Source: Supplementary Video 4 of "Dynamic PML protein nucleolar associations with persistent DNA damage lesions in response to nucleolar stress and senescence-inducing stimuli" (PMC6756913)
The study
The authors expose non-cancerous human cells, mainly RPE-1 hTERT (telomerase-immortalised retinal pigment epithelium), to a senescence-inducing dose of the topoisomerase II inhibitor doxorubicin, and use time-lapse and super-resolution microscopy to study how PML protein and the nucleolus respond.

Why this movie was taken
It is one of four videos (4-7) accompanying Figure 4A, in which single cells were followed live in 0.75 µM doxorubicin. The cells stably express EGFP-PML IV (PML isoform IV with a green fluorescent tag, shown here in greyscale), which reports where PML is; PML is the structural component of PML nuclear bodies. This line carries no nucleolar or DNA marker. Single panel, cropped, 13 frames, widefield 40x imaging at 37°C. Filming was done in three sessions covering 2-24, 24-48 and 48-72 h after drug addition; which session this clip comes from is not stated with the file, though its order suggests the earliest. No clock or scale bar is printed and the frame interval is not given.

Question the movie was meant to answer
Does the distribution of EGFP-PML IV in the nucleus change during doxorubicin treatment, and if so when, where and in what form?

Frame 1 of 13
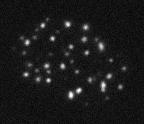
This nucleus belongs to an RPE-1 cell already at least two hours into doxorubicin, and nearly all its visible EGFP-PML IV is packed into separate nuclear bodies. About three dozen compact foci of unequal brightness are scattered across the nucleus, with little signal between them. From other work, PML proteins assemble into roughly spherical shells, held together by their coiled-coil motifs and by SUMO binding, which recruit partners such as SP100 and DAXX and exchange PML with a dilute nucleoplasmic pool. Dimmer foci may be smaller bodies or simply out of focus in widefield. A few elongated ones are probably neighbouring bodies touching, fusing or splitting, which one frame cannot decide.

Doxorubicin traps topoisomerase II on cut DNA and intercalates between bases. It therefore breaks DNA and can also impede RNA polymerase I, disturbing the nucleolus, where ribosomes are made. PML is normally largely excluded from nucleoli, but in doxorubicin-treated RPE-1 cells fixed and stained in other work it gathers on them as bowls, funnels or closed balloons (PMC11466457). The movie asks whether this nucleus redistributes PML that way. So far no cap, arc or ring is resolved. One very faint wisp of EGFP-PML IV lies among three bodies on one side, the strongest such haze away from any body; it could be early gathering or a dim body out of focus. The nucleoli are unlabelled, so the dark gaps cannot be assigned to them, and tagged PML IV expression may itself raise body number.

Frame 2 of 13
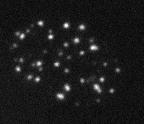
The nucleus has drifted and turned by about 5 degrees as a unit, carrying its PML bodies with it. Most can be matched to their earlier selves with their neighbours preserved. In other cells, PML bodies are hemmed in by chromatin and move only short distances within it, which would fit this shared motion.

On top of that, the elongated bodies behave locally. Two have swung by about 70 degrees, far more than the nucleus turned, and a third, made of two unequal lobes in both frames, has swung by about 45 degrees. They are probably paired bodies pivoting around each other, with tumbling or unresolved fusion and splitting as alternatives. One dim focus at the nuclear edge is no longer distinct; it may have merged with its bright neighbour or left focus.

A diffuse patch of EGFP-PML IV now lies between bodies, where there was only a faint wisp before. It stands clearly above background, though far dimmer than any bright body. It could be PML on an unlabelled nucleolus, or simply out-of-focus signal. No cap or ring is resolved, so PML remains overwhelmingly in compact bodies.

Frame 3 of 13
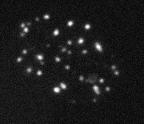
EGFP-PML IV is beginning to build up somewhere other than compact bodies. The faint patch from the last frame is brighter, still lies among the same neighbouring bodies, and is broader than any of them. Its persistence and gain make chance background or a body out of focus less likely. It is probably PML gathering on or over an unlabelled nucleolus stressed by doxorubicin, with widefield blur flattening a cap or shell into a smooth patch. The patch is not uniform: its margin toward the large two-lobed body is brighter than its middle, a possible first trace of an edge, although no arc is resolved. The bordering bodies are at most slightly dimmer, within the usual variation between frames, so their dispersal is not an obvious source; a dilute pool could supply it.

Elsewhere, PML bodies still dominate. The nucleus turns further as a unit, while several dim bodies close on brighter partners. At least two bright-dim pairs now appear as single elongated foci, through contact, fusion or overlap in projection. Two bodies near one edge have also approached each other but remain separate.

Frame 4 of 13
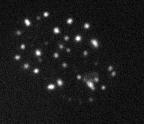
The EGFP-PML IV patch now meets neighbouring PML bodies, which strengthens the reading that PML is gathering on a real nuclear structure, probably a nucleolus stressed by doxorubicin. The patch has persisted and widened. The large elongated body has moved toward it by more than the nucleus drifted, while the smaller round body has kept nearly its place and been reached by the widening patch; both now border it. So docking of one body and growth of the PML layer may both be at work, though overlap in projection remains possible. Brighter signal on the side facing the large body could be the start of a rim, but compression makes the patch's fine texture unreliable, so no cap or shell is resolved. The large body has not dimmed. The smaller one has lost about a quarter of its peak brightness since the first frame, so it may be giving PML to the layer or leaving focus.

Elsewhere, two bright bodies in a cluster at the nuclear edge have become one elongated focus, by contact or fusion, and a dim companion is no longer distinct. Another bright pair, nearly touching before, has moved apart, so closeness alone does not commit bodies to fuse.

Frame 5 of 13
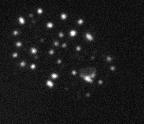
PML is now taking on a polarised form at the probable nucleolus: the dense EGFP-PML IV lies along one side and a fainter sheet extends away from it. The large elongated body and its smaller neighbour have drawn closer and are joined by continuous signal, while a weaker arm reaches out on the other side, so together they make a shallow cup beneath the patch. This is the first shape in the movie that resembles a cap, and it strengthens last frame's hint of a rim. Probably the bodies have docked on the nucleolar surface and PML is spreading along it. Fusion of two bodies beside an independent PML layer would look similar, and blur hides any true shell. Both bodies still stand out, so they have not simply dissolved into the sheet.

Elsewhere PML stays in compact bodies. One bright pair has pivoted without fusing and a dimmer pair at the nuclear edge has separated, so the spreading is confined to this one site.

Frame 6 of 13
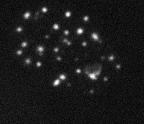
The cap-like PML structure is now developing into a deeper cup, which strengthens the reading that PML is spreading along the surface of a rounded object, probably a doxorubicin-stressed nucleolus. The dense base persists, and the side arms of EGFP-PML IV now climb from it around a dimmer interior, the longer one on the side where the smaller body had docked. That body is no longer a distinct focus: it has probably been drawn out into the arm, although it may be merging with the base or turning out of view. The large body has lost its clear elongated outline but remains bright, so it could be anchoring the cap without emptying into it. The far side stays open and faint, and blur cannot separate a partial shell from a tilted cap.

Elsewhere PML remains in compact bodies with no obvious general loss. Two dim bodies have come into contact and the bright pair has pivoted closer, but neither pair has formed a sheet or arc.

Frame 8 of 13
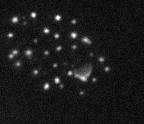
The cap is maturing: PML is becoming a more continuous layer along the probable nucleolus. Both side arms now run smoothly into the base, the longer one reaches farther round, and the fainter sheet between them has brightened. The dense base is slightly dimmer but still the brightest point. Meanwhile the rest of the structure has gained over six times as much EGFP-PML IV signal as the base has lost. Spreading from the large body can therefore explain only a small part of the new layer. Most was probably added from the nucleoplasmic pool or other bodies, although tilt bringing more of the layer into focus could contribute. The far side is still open, so this is a partial cup rather than a closed shell. The shorter arm has grown out toward a round body that has held its place in the nucleus and keeps its shape.

Away from the cap, one bright elongated body has become longer and dimmer. It may be flattening onto another surface, but a dim companion lay beside it, so rejoining or tumbling is equally plausible. Two dim bodies in contact now appear as one focus, while the bright pair has moved apart and remains compact.

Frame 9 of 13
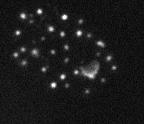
PML is wrapping farther around the probable nucleolus, so the cup is deepening toward a partial shell. The shorter arm now rises more steeply from the base, and the longer arm has brightened and begins to curve inward over the far side. Between them, the sheet shows a dimmer centre bordered by stronger EGFP-PML IV. This is what a layer covering a rounded object would give in projection, although a tilted cap remains possible. The bright base persists, so spreading has not used up the dense PML there. The round body beside the shorter arm stays separate and compact: proximity to the cap is not enough to draw a body in.

The other long, dim body has shifted toward the nuclear edge by roughly a twelfth of the nuclear width, far more than its neighbours moved. It is slightly shorter but still elongated, and a dim focus now lies on the side it left. This makes my flattening suggestion unlikely. It was probably bodies in contact that parted, one carrying most of the PML away, though the dim focus could have arrived from elsewhere. The touching pair at the opposite nuclear edge has also separated.

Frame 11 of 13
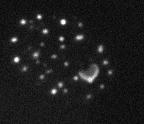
PML is consolidating on the probable nucleolus into a continuous, sharply edged layer. Both arms of EGFP-PML IV have brightened along their length and join at the dense base, which has not shrunk and is still the brightest point, around a dimmer interior well above background. The whole structure carries about a fifth more signal than two frames ago. Surrounding bodies have not sharpened or brightened similarly, so a focus change alone is unlikely. This is the clearest evidence so far for a curved shell. Because arms and base gain together, it is probably built by continued addition of PML, from the pool or from bodies elsewhere, rather than by the base spreading out. The far side remains open, perhaps because binding sites there are missing or not yet exposed. The round neighbour still keeps its shape beside the shorter arm.

Elsewhere, the pair that had separated at the nuclear edge closed again and became one round, brighter focus, favouring fusion over mere contact, although stacking in depth could mimic it. Another bright body and its dim companion now form one elongated focus. Neither makes an arc, so merging bodies is not itself what produces a cap.

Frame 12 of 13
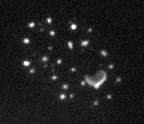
The PML cap persists on the probable nucleolus and is still gaining PML, but it is not closing. Its total EGFP-PML IV signal has risen by about a tenth, and unevenly: the dense base is brighter and now extends into the lower part of the longer arm, while the shorter arm is softer and steeper without clearly losing signal. PML is therefore probably being added near the base and longer arm rather than moved there from the rest of the layer, although the nucleolar surface beneath may also be changing shape. A slight tilt of the cup could look similar, so the even layer of the last frame may have been partly a matter of orientation. The dimmer interior stays above background and the far side open, still consistent with a partial shell. The round neighbour remains compact beside the shorter arm after many frames, so adjacency alone does not recruit a body.

Elsewhere, two bodies that were separate now form one two-lobed focus, and a dim body has apparently joined a brighter neighbour, by contact, fusion or overlap. The nucleus drifts with its remaining bodies compact, so PML's spread is still confined to this one site.

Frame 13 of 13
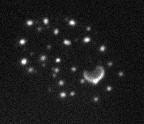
PML ends the movie as a rounder cup on the probable nucleolus, still not a closed shell. Both arms of EGFP-PML IV now bow outward, the shorter one has regained a clear edge, and the longer one hooks inward at its tip. The softening of the shorter arm last frame was therefore probably tilt or a passing shape change, not PML loss. Total signal in the cup is unchanged from the last frame, the first pause in its growth for several frames. The dense base persists and grades into a longer arm that is brighter than the shorter one, so PML has not evened out along the layer. The open side may lack binding sites, though a tilted cup could exaggerate the gap. The round neighbour is dimmer than in recent frames, back to about its starting brightness, but still compact and separate, so there is no clear sign of it feeding the cap.

Elsewhere, one two-lobed focus has become a single bright oval, favouring fusion, while another has pivoted and stays elongated. The dim body that seemed to join its neighbour last frame is separate again, so that was only contact or overlap. Somewhat fewer bodies are distinct than at the start, through merging, focus or uptake into the cap. PML thus accumulated at one site, from patch to cup, while most bodies stayed compact.

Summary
PML normally assembles into nuclear bodies that exchange protein with a dilute nucleoplasmic pool, and other work shows that it can move onto nucleoli under some stresses. No clock is printed, so times are frame numbers. At frame 1 this doxorubicin-treated nucleus held about three dozen compact EGFP-PML IV bodies, one very faint wisp among them and no resolved cap. The wisp grew into a patch by frames 2-3. By frame 4 a large elongated body had moved to its border and the widening patch had reached a smaller one; at frames 5-6 the combined structure became a cup with a dense base and rising arms. The arms then lengthened and brightened while the base persisted, giving a sharply edged, partly closed layer by frame 11 that rounded but stayed open at frame 13. The signal there, counting the two bodies from the start, rose about 2.4-fold, so those bodies cannot be the only source. PML was probably added over a stressed nucleolus from the pool, and perhaps from other bodies, several of which dimmed. Elsewhere bodies met, parted and sometimes apparently fused, leaving somewhat fewer distinct foci but no second cup.

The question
Yes, the distribution changes, but only at one site. EGFP-PML IV goes from compact bodies with a bare trace of haze (frame 1) to a patch (frames 2-3) bordered by bodies (frame 4), a cup (frames 5-6) and a bright curved layer (frames 11-13), while most bodies stay compact. The movie answers the form of the change clearly and its location and timing only partly. The site lies among bodies on one side of the nucleus, and calling it nucleolar is an inference, since no nucleolar marker is present. It matches the published order in doxorubicin-treated cells, where diffuse PML first gathers at a nucleolar cap as a bowl, most often one to two days into treatment (PMC11466457). Order is clear here, but hours are not. Without an untreated control, one cell cannot show that doxorubicin caused the change, and widefield blur cannot separate an open shell from a tilted cap.

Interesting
1. The diffuse patch preceded the bordering of the two bodies, and the later growth exceeded what they held. Pool PML may mark the surface first and keep building it, with bodies as a minor addition. Confidence is moderate: two companion movies (Supplementary Videos 2 and 7) also show a diffuse patch becoming a crescent, with no large body visibly docking, but out-of-focus supply cannot be excluded. Fast 3D imaging with a nucleolar marker, plus photoactivating PML in single bodies, would show order and source.

2. Two bodies apparently joined the cap, yet a round neighbour held its place and stayed compact as the shorter arm grew up to it, brightening by about a third to mid-movie and ending about as bright as it began. Bodies may differ in composition or SUMO state, or the neighbour may lie at another depth. Its persistence is fairly certain; selectivity is a guess. Super-resolution imaging for SP100, DAXX and SUMO, and SUMO-binding mutants of PML, would test it.

3. The cup kept a dense base and an open side. The base may mark a privileged attachment site, perhaps a nucleolar cap of damaged ribosomal DNA, which PML wraps after doxorubicin in other work (PMC11466457), or simply the place where the large body docked. The polarity is likely real, its cause speculative. Imaging ribosomal DNA, UBF and γH2AX in 3D, with FRAP of base and arms, would help.

